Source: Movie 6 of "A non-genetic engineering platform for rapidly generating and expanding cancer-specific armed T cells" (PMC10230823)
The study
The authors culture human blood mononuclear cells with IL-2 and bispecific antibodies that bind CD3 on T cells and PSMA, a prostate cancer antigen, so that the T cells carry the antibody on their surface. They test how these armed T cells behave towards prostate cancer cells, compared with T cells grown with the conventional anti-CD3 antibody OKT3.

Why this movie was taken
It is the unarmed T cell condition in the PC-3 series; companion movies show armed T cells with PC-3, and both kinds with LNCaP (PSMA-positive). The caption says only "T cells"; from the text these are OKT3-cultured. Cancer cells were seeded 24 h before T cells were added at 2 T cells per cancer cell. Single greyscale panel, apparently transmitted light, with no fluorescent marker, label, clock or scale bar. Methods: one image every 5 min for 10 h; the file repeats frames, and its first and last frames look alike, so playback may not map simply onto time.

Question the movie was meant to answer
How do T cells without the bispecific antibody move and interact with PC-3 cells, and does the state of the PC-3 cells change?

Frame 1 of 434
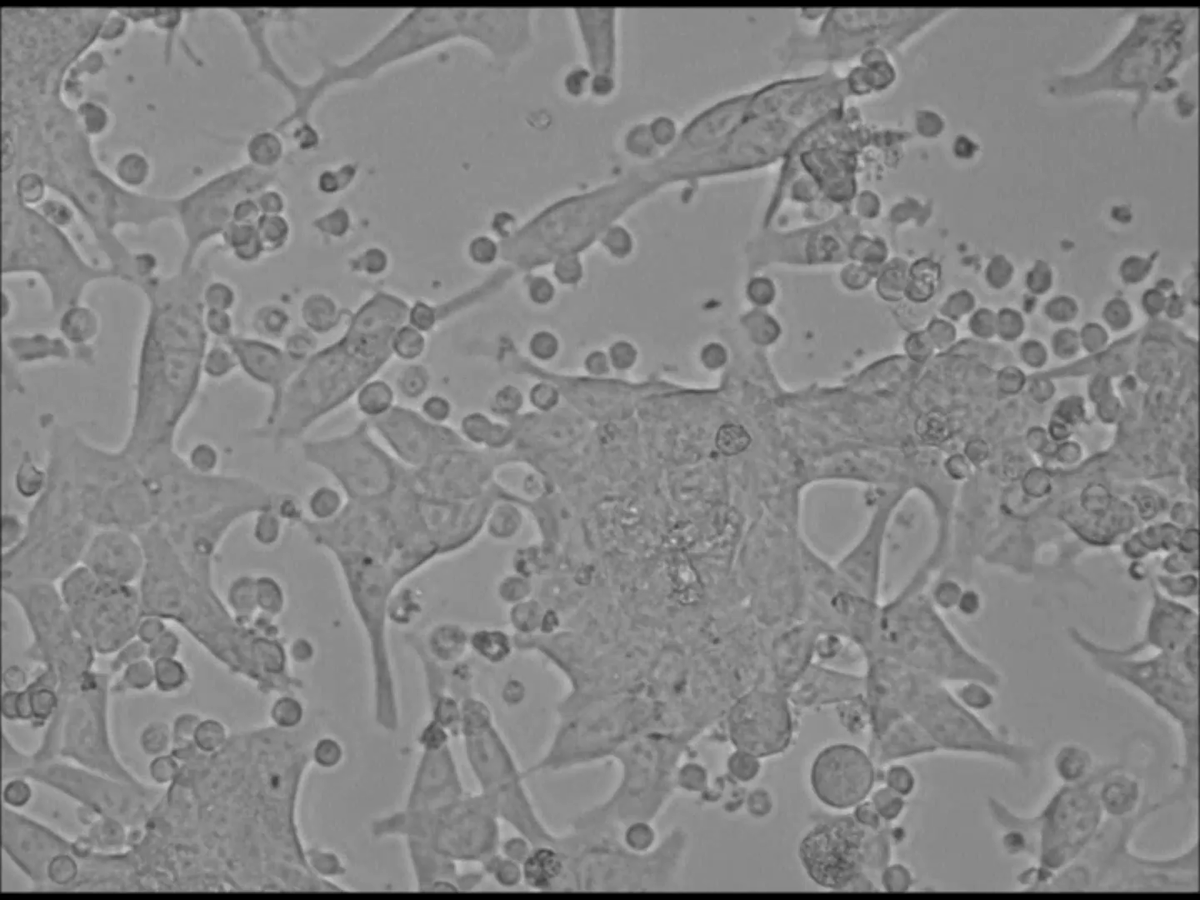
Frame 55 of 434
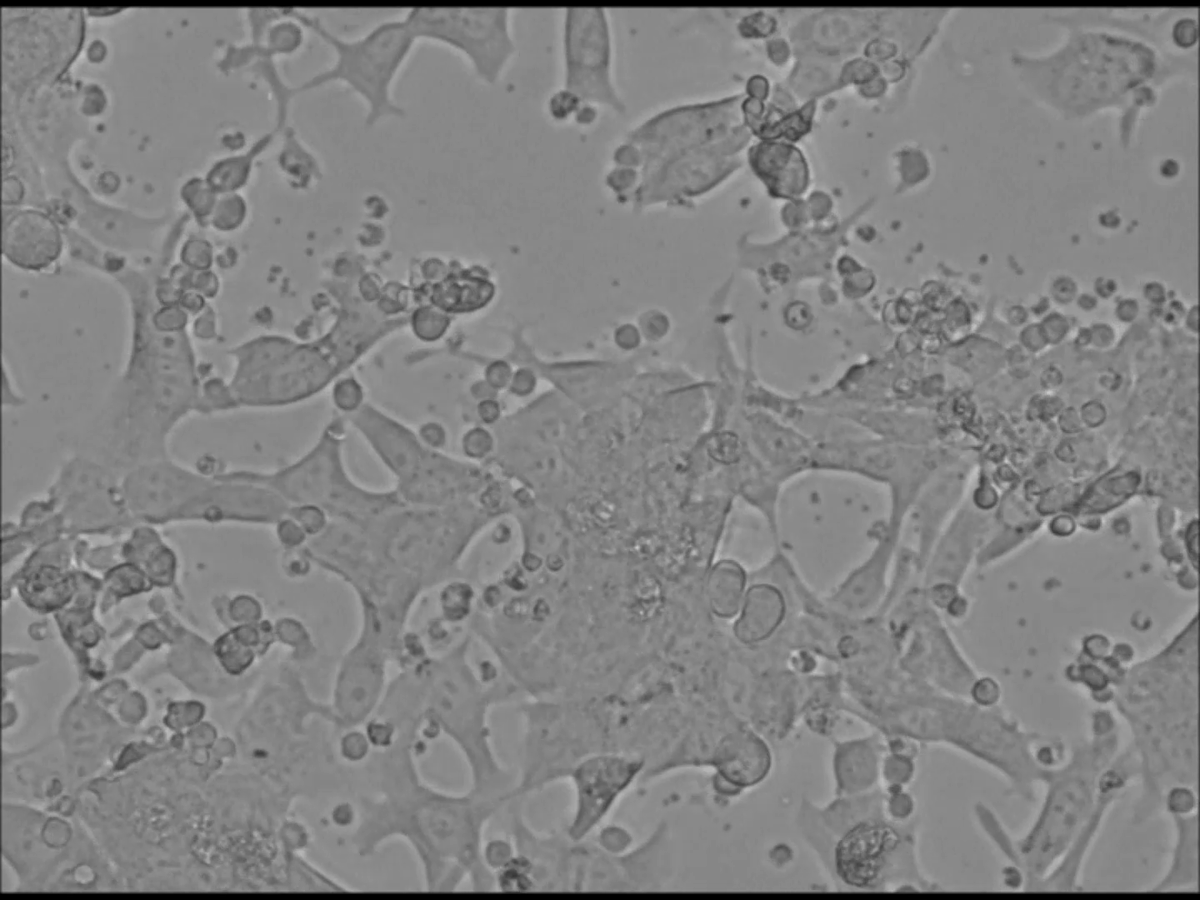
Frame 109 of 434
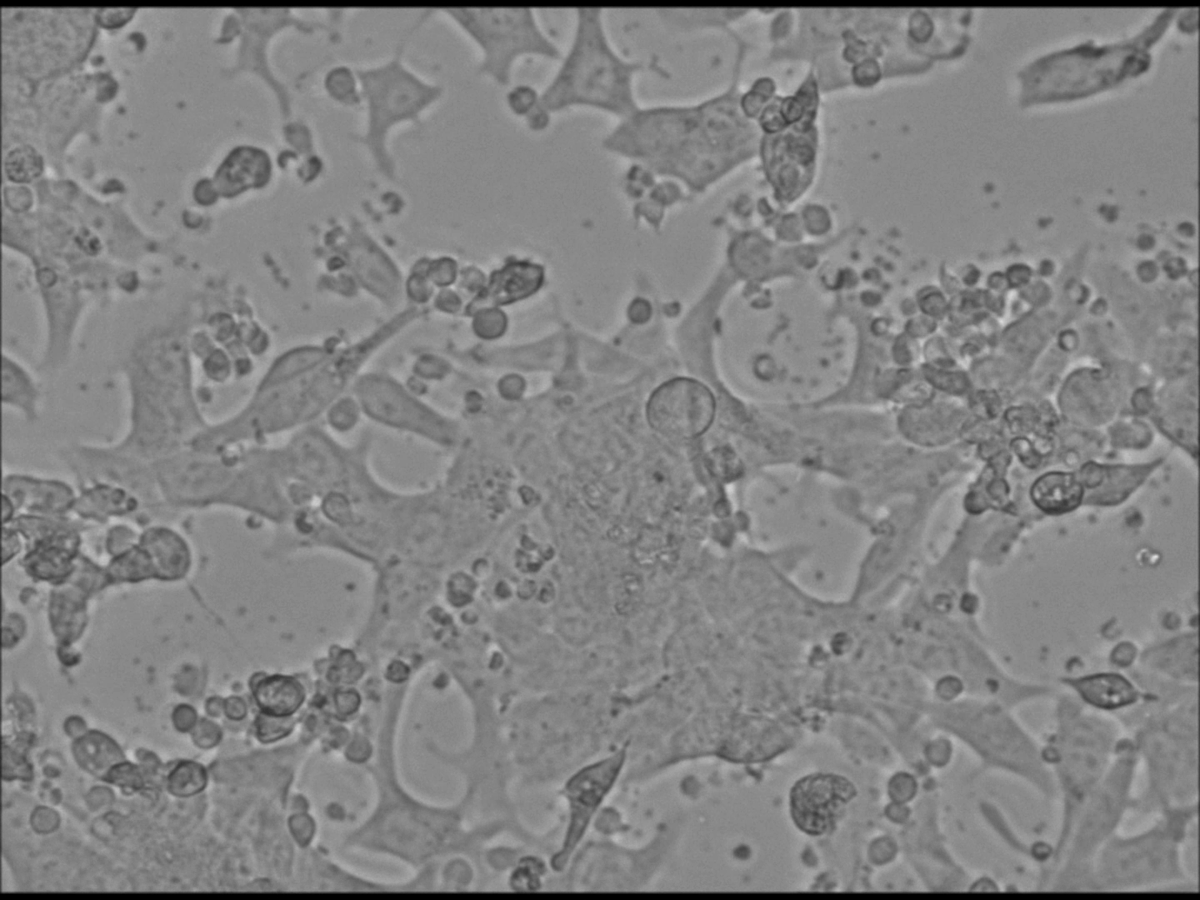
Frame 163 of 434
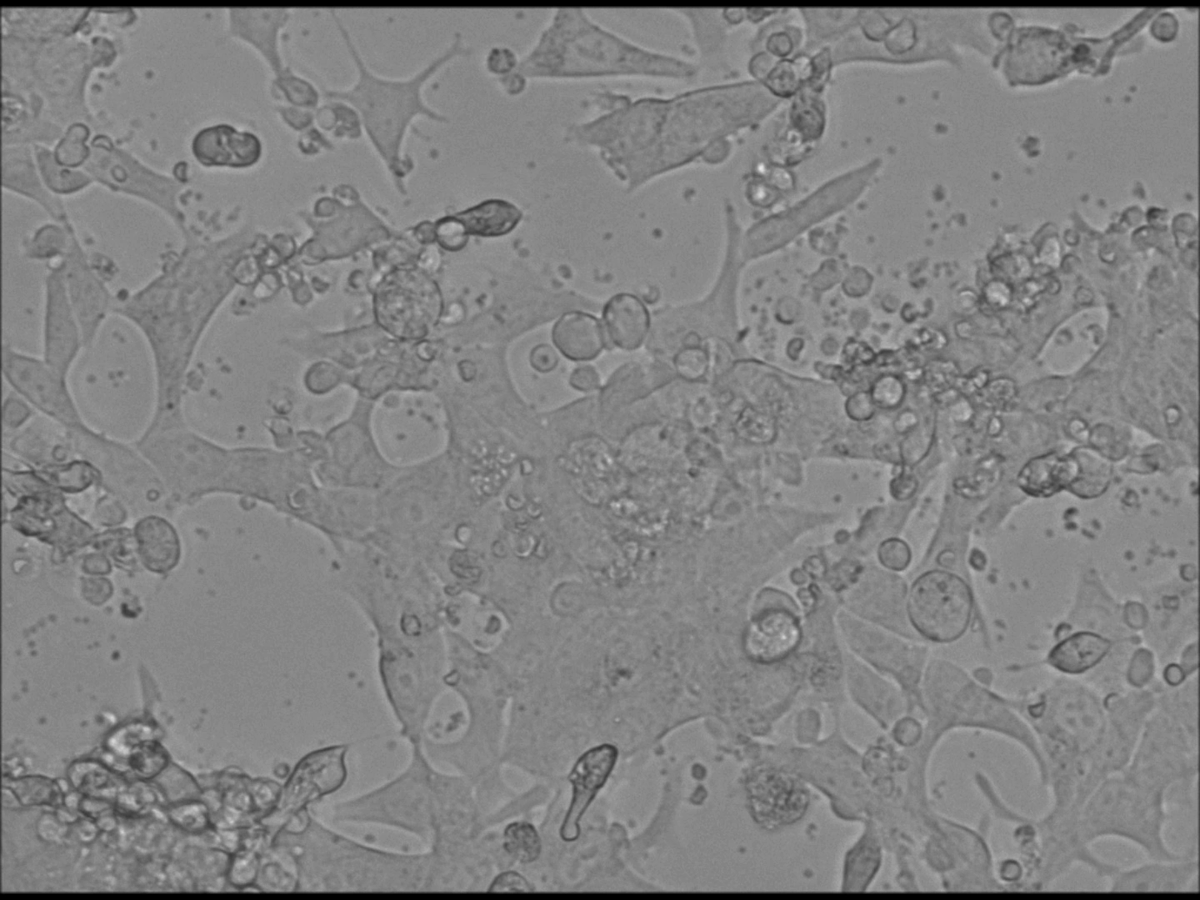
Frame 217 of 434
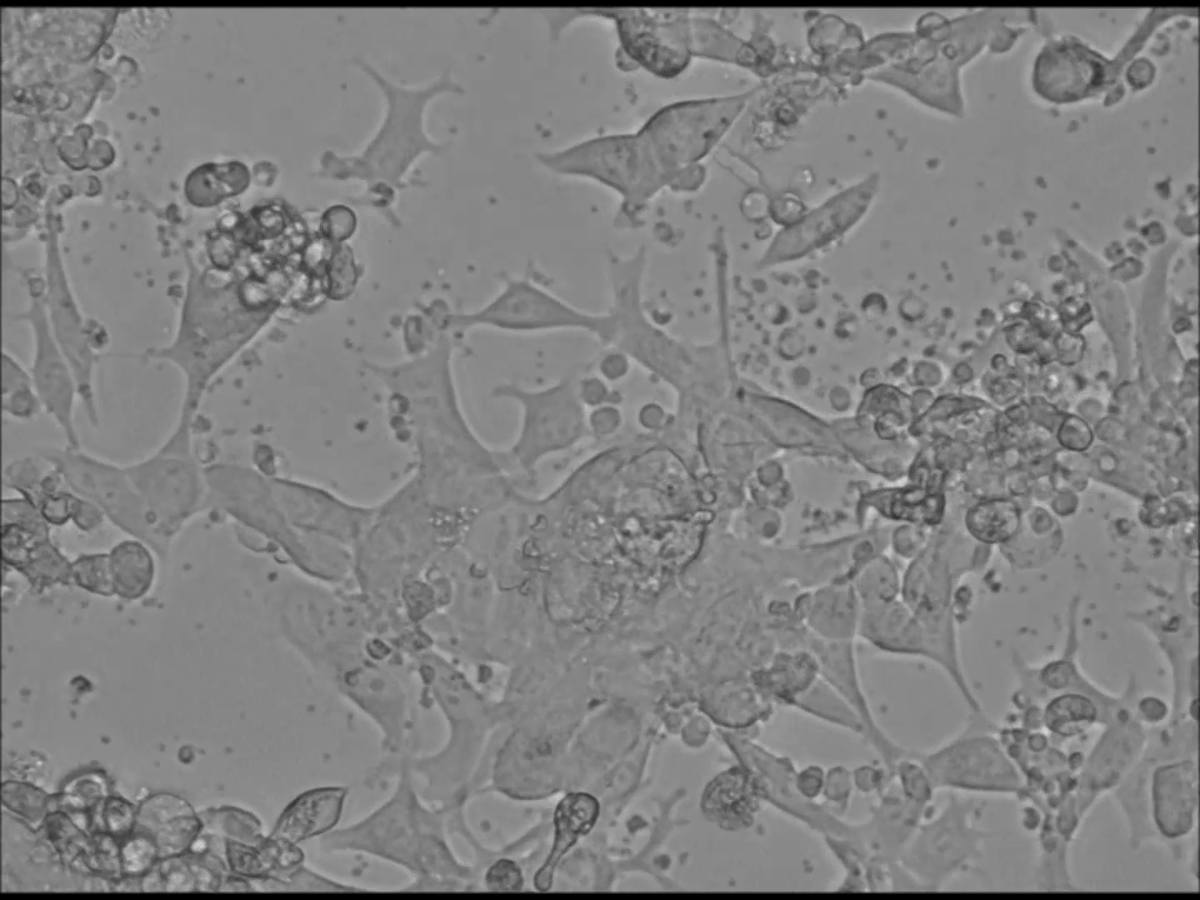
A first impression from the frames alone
Near-total loss of spread cancer cells in a movie captioned as unarmed T cells on PC-3. Seen: a confluent island with many spindles at frame 1 becomes rounded, granular clusters by frames 379-420, with T cells on many cells before they collapse. Established: a PSMA engager was reported not to bind PC-3 (PMC9727128), and this condition is meant to have no bispecific antibody. Inference: either captions and files are out of step (the cells resemble those in the LNCaP files, so this could be armed T cells on LNCaP), or OKT3/IL-2-grown cells kill without PSMA through alloreactivity, NKG2D or residual NK cells. Either answer changes how the movie works as a control.

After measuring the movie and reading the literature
Control movie is really an armed T-cell movie
The movie captioned as unarmed T cells with PC-3 cells does show the cancer cells collapsing, but the paper's own Figure 3D prints the same field as antibody-armed (hole-knob) T cells on LNCaP cells, so the published movie files and captions are out of step.

Two things could not be tested: the original file metadata are unavailable, and there is no cancer-cell-alone well or death marker. The picture of Figure S6 could not be displayed. The account rests on matching by eye and a rough count.

The collapse is real. At frame 1 the cancer cells form a flat sheet with many spindles; by about frame 390 most are rounded, granular and clumped among T cells and debris. By an unblinded grid count, spread cancer cell fell from about 29 to about 4 of 70 points, while file 2 stayed near 25 of 70. Two automatic measures failed, one giving a rise in file 5, which visibly collapses. The file loops to its first image at frame 433, which is not recovery.

The surprise lies in the caption. The paper says that neither armed nor OKT3-grown T cells attacked PC-3, citing this movie. Yet Figure 3D prints this field as hole-knob armed T cells on LNCaP. The central sheet with two holes and the long spindle at 0 h match frame 1; the dark twin oval and tadpole-shaped cell at 4 h match about frames 149-163; the double dark cell and tilted mottled cell at 8 h match about frame 390. Figure 3E plots the loss, with about 15% of area left at 8 h.

The shift holds in 4 of 4 files that I could match. File 2, captioned as armed, is the OKT3 column, with its black debris object and persisting spread cells. File 4 is the scFv-Fab column and file 5 the scFv-scFv column. Files 1 and 7 share another format and different-looking cells. I infer that file 1 is a PC-3 movie placed first and that the LNCaP movies follow in caption order; files 3 and 8-10 were not opened.

So the first reader's mislabelling branch is supported and made specific, and the branch of PSMA-independent killing of PC-3 loses its evidence. PSMA-directed killing is untested by this movie; it follows from the figure label and LDH assay. In PMC9727128 a PSMA engager did not bind PC3, though one variant lysed some.

One detail does not fit neatly: at 5 min per image the '8 h' panel is near 9 h and the '4 h' panel near 3.4-3.75 h, so the figure's hours are approximate.

The result is the paper's own under the wrong file number. File 6 should not be reused as an unarmed PC-3 control.

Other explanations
1. Caption right; OKT3/IL-2 T cells kill PC-3 by alloreactivity, NKG2D or residual NK cells (under 2%). For: T cells on cells before collapse. Against: same field printed as armed + LNCaP; PC-3 cytotoxicity near zero in all groups (Figure 3A). Blocking or NK-depletion tests cannot be run here.
2. Only the unarmed movies 1 and 6 exchanged, so file 6 is OKT3-T + LNCaP (under 1%). Against: the OKT3 column matches file 2.
3. Figure 3D wrong and file captions right (about 1%). Against: file format and cell appearance group files 2, 4, 5, 6 together, and the order of columns fits the caption order shifted by one. Original metadata, which would settle it, are not available.
4. Starvation, phototoxicity or focus as main cause (under 2%). Against: file 2, same format and matched to the same cell line, keeps about 25 of 70 points on spread cells. A cancer-cell-alone well is missing, so a minor contribution is not excluded.

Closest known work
PMC10230823 (opened): Figure 3D,E is the same experiment and the same field; only the movie's label differs. PMC9727128 (opened): an anti-CD3 x anti-PSMA engager bound LNCaP and C4-2 but not PC3 or Du-145; with PBMC, the WT and NB forms lysed only PSMA-positive lines, while the HB form gave some lysis of PC3 and Du-145. Same target logic; differs in soluble engager, PBMC and 48 h endpoint. PMC7214537 (not opened, abstract): armed anti-CD3-activated T cells kill CS1+ myeloma. Left as new: only that files 2, 4, 5 and 6 do not carry the captions that Figure 3D gives their fields.

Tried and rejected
Texture occupancy and lamella segmentation failed on movies with visible outcomes. A first measuring script returned nothing. A simple swap of Movies 1 and 6 was rejected by the Figure 3D matches. Which PC-3 condition file 1 shows is undecided (files 8-10 and the picture of Figure S6 not seen). Cell line was judged by appearance and figure label only.

